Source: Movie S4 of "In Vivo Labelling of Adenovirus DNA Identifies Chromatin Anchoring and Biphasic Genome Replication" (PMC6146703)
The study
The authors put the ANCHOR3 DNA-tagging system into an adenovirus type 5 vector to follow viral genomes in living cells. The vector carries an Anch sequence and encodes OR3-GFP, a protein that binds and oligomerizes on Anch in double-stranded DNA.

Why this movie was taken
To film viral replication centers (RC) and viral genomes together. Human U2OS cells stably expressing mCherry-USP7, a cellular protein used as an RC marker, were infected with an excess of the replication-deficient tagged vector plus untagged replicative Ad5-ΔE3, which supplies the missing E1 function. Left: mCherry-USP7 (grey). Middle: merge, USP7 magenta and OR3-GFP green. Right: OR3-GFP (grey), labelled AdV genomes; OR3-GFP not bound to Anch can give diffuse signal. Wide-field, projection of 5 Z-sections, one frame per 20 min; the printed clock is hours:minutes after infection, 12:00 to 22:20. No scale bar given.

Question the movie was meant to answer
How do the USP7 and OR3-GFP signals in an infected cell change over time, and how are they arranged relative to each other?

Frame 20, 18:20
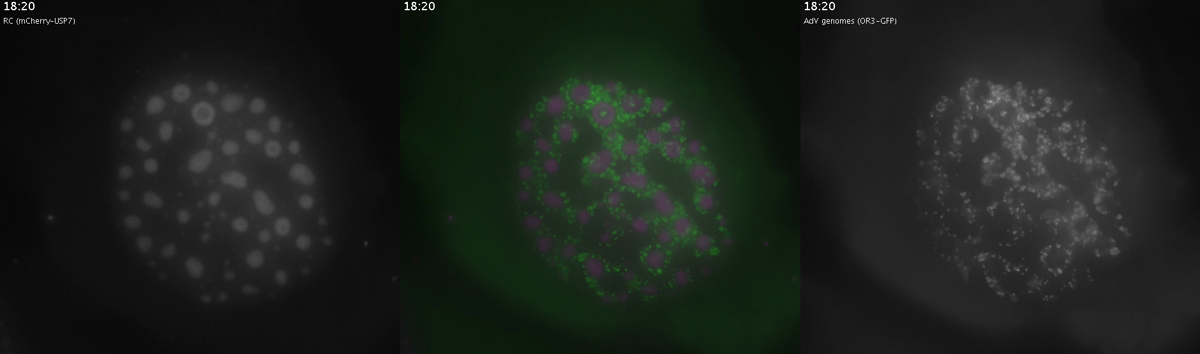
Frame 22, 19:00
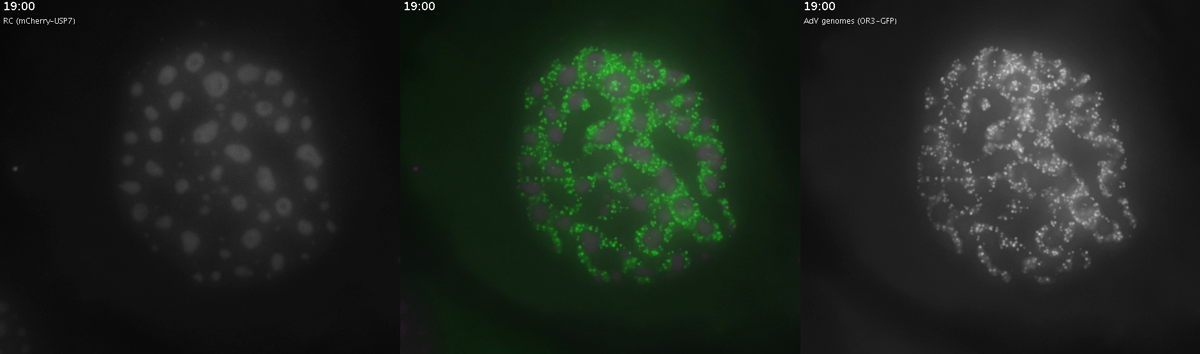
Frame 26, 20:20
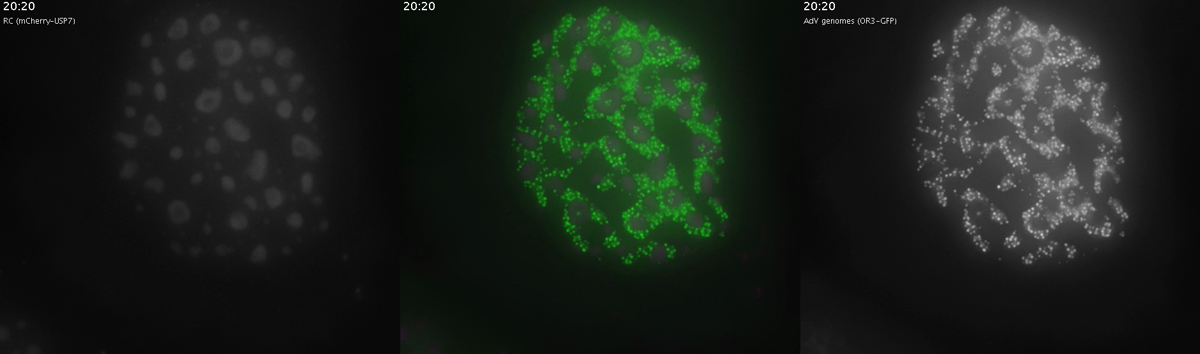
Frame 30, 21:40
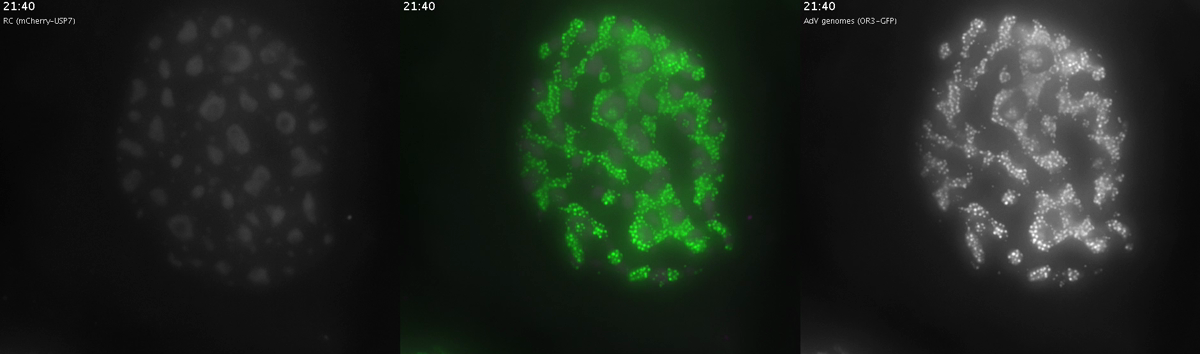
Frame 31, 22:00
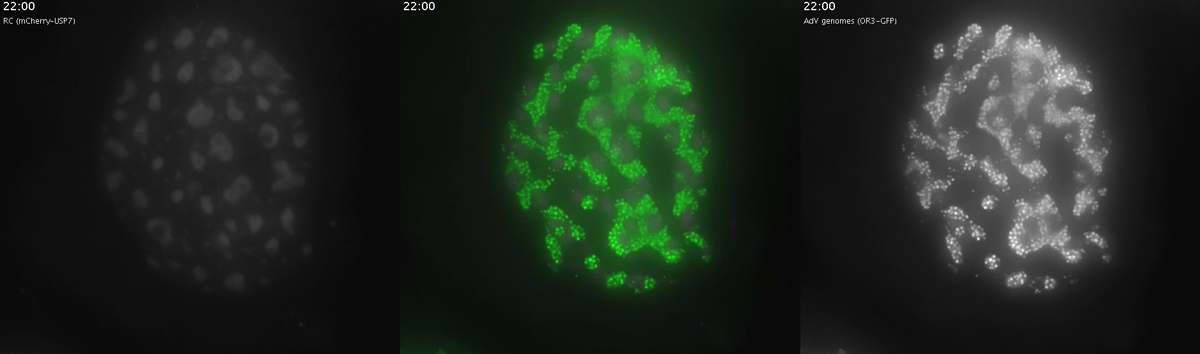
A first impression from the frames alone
Nested arrangement: genomes outside, a USP7 shell, and a second genome group inside that opens into a small ring. Seen: a group of specks sits within the outline of the large body, separated from the outer genome crowd by a nearly speck-free band. By about 20:00 to 20:20 it looks like a small ring, off center, with thicker USP7 on one side. Similar central groups appear in other bodies. Inference: the USP7-rich material may have two surfaces, each collecting double-stranded products, like a multiple emulsion. The inner space could be a real separate compartment, made by trapping during fusion or by internal synthesis. Projection of 5 sections leaves some doubt about inside versus above.

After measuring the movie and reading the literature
Viral genomes appear inside hollowing replication bodies
In one filmed adenovirus-infected cell, labelled viral genomes gather around replication bodies and, in some of them, also as a small group over a hollow in the middle; most of these hollows later fill again, and one clearly opens into a crescent.

Limits first. This is one cell in projection. Whether the inner genomes are enclosed, and where they are made, cannot be tested here; the other replication movie, S5, has no USP7 and shows no clear nested group.

Adenovirus replication bodies, marked by USP7, first have genome specks around them. The reader saw a second group within a hollow body. It is there, and earlier than stated. The large body is solid at frame 17; one speck is central in frames 18-20 while USP7 there falls from 37 to 26 against a rim near 37. Inner specks rise to about 4-7 by frames 22-27, with none in the 0.6-0.9 radius zone through frame 24. The shell then becomes lopsided (sector ratio 0.80 to 0.43) and ends as a crescent. Against this, the dip is weak and displaced at frames 21-24.

It is not one odd body. The core/mid speck ratio beats random placement in 9 of 11 frames (20-30), failing at 20 and 28. The number of bodies with a core speck is itself below random, because bodies exclude genomes overall; the evidence is the concentration towards the centre. Of 19 tracked bodies, 16 show a core speck at some time and 8 hollow. A speck comes first in 6, in the same frame in 1, and after the hollow in 1. This order depends on thresholds and on OR3-GFP brightness.

The same tracking narrows the story. Five of the 8 hollows refill, often losing their specks; body 15 keeps a core speck with no hollow; and only 1 of 19 clearly opens into a crescent. Interior genome groups are therefore seen, but a general inside-out route to late bodies is not. Pockets open above or below remain a serious rival, and specks lying over solid bodies probably explain some cases. Fusion just before onset is disfavoured only for the large body. The two-surface emulsion is untested and the small ring unresolved.

The source paper has part of this: 'genome accumulation in their centers' in the text, hollow USP7 bodies in Fig 7A, ring-like bodies and then crescents in Fig 5B. The nearest paper opened, PMC8473285, already places new viral DNA in the hollow spaces of DBP assemblies; PMC11506174 separates enclosed from outside DNA by age. What is left is the live order and the frequent refilling, in one cell. Fast optical sections around frames 17-24 with a nucleotide pulse would decide between cavity, pocket and overlap.

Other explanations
1. Pocket, tunnel or torus open above or below, about 0.25. For: refilling in 5 of 8 and loss of specks fit a body turning or a pocket opening. Against: nothing decisive. 
2. Specks above or below a solid body, about 0.1 for hollowing bodies, likely for some others. For: body 15 (no dip), weak dip at f21-24 in body 0. Against: core excess over placement null, dips with specks in 8 bodies.
3. Trapping in fusion, about 0.15 for the large body. Against: area steady 402, 392, 386 px over f16-18 and a lone central speck. Not excluded before f16, when OR3-GFP was dim. Not tested for other bodies.
4. A genome already inside, unmasked as OR3-GFP becomes available: about 0.3 for the first speck. Also explains speck-before-hollow order, which depends on thresholds.
5. Two product-collecting surfaces (multiple emulsion), about 0.1: no measurement tests it, and inner specks form a central group rather than a lining.
6. Defocus rings or display artefact, below 0.05 for the groups; doughnut specks at f19-22 and in Fig 6A make the small ring untrustworthy.

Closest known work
Nearest: PMC8473285 (Hidalgo et al. 2021; passages opened): hollow, subcompartmentalised DBP assemblies with EdU-labelled new viral DNA in the hollow spaces. Same arrangement of inner DNA; fixed cells for DNA. Left as new: live order in single bodies, with outer and inner specks together, and the refilling of most hollows.
PMC11506174 (opened): intermediate-replicated DNA enclosed by DBP, early-replicated DNA outside; fixed cells.
PMC11448090 (opened): DNA-filled ViPR bodies surrounded by DBP rings.
PMC7077188 (review, opened): ssDNA site with peripheral replicative zone, later rings round ViPR bodies.
PMC7343190 (opened): DBP rings around late compartments, with an antibody-penetration warning.
The 2016 Komatsu Traffic paper, which defined late RC, was not available in the searches. PMC10897327 was seen in search only.

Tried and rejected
Rejected: that founder speck, multiplication and one-sided opening is the general route (clear opening in 1 of 19 bodies; 5 of 8 hollows refill). Failed segmentations not used: f28, 30, 32; f28; body 3 in a check. A check's label promised a placement null that was not run; it was run in a check. Partial correlation of core specks with USP7 dip given area is unstable (0.01 at f20, -0.16 to -0.61 at f22-28), so size is a remaining confound. The two-surface idea and the inner ring are unsupported. No clear nested group in S5, but no USP7 reference there.

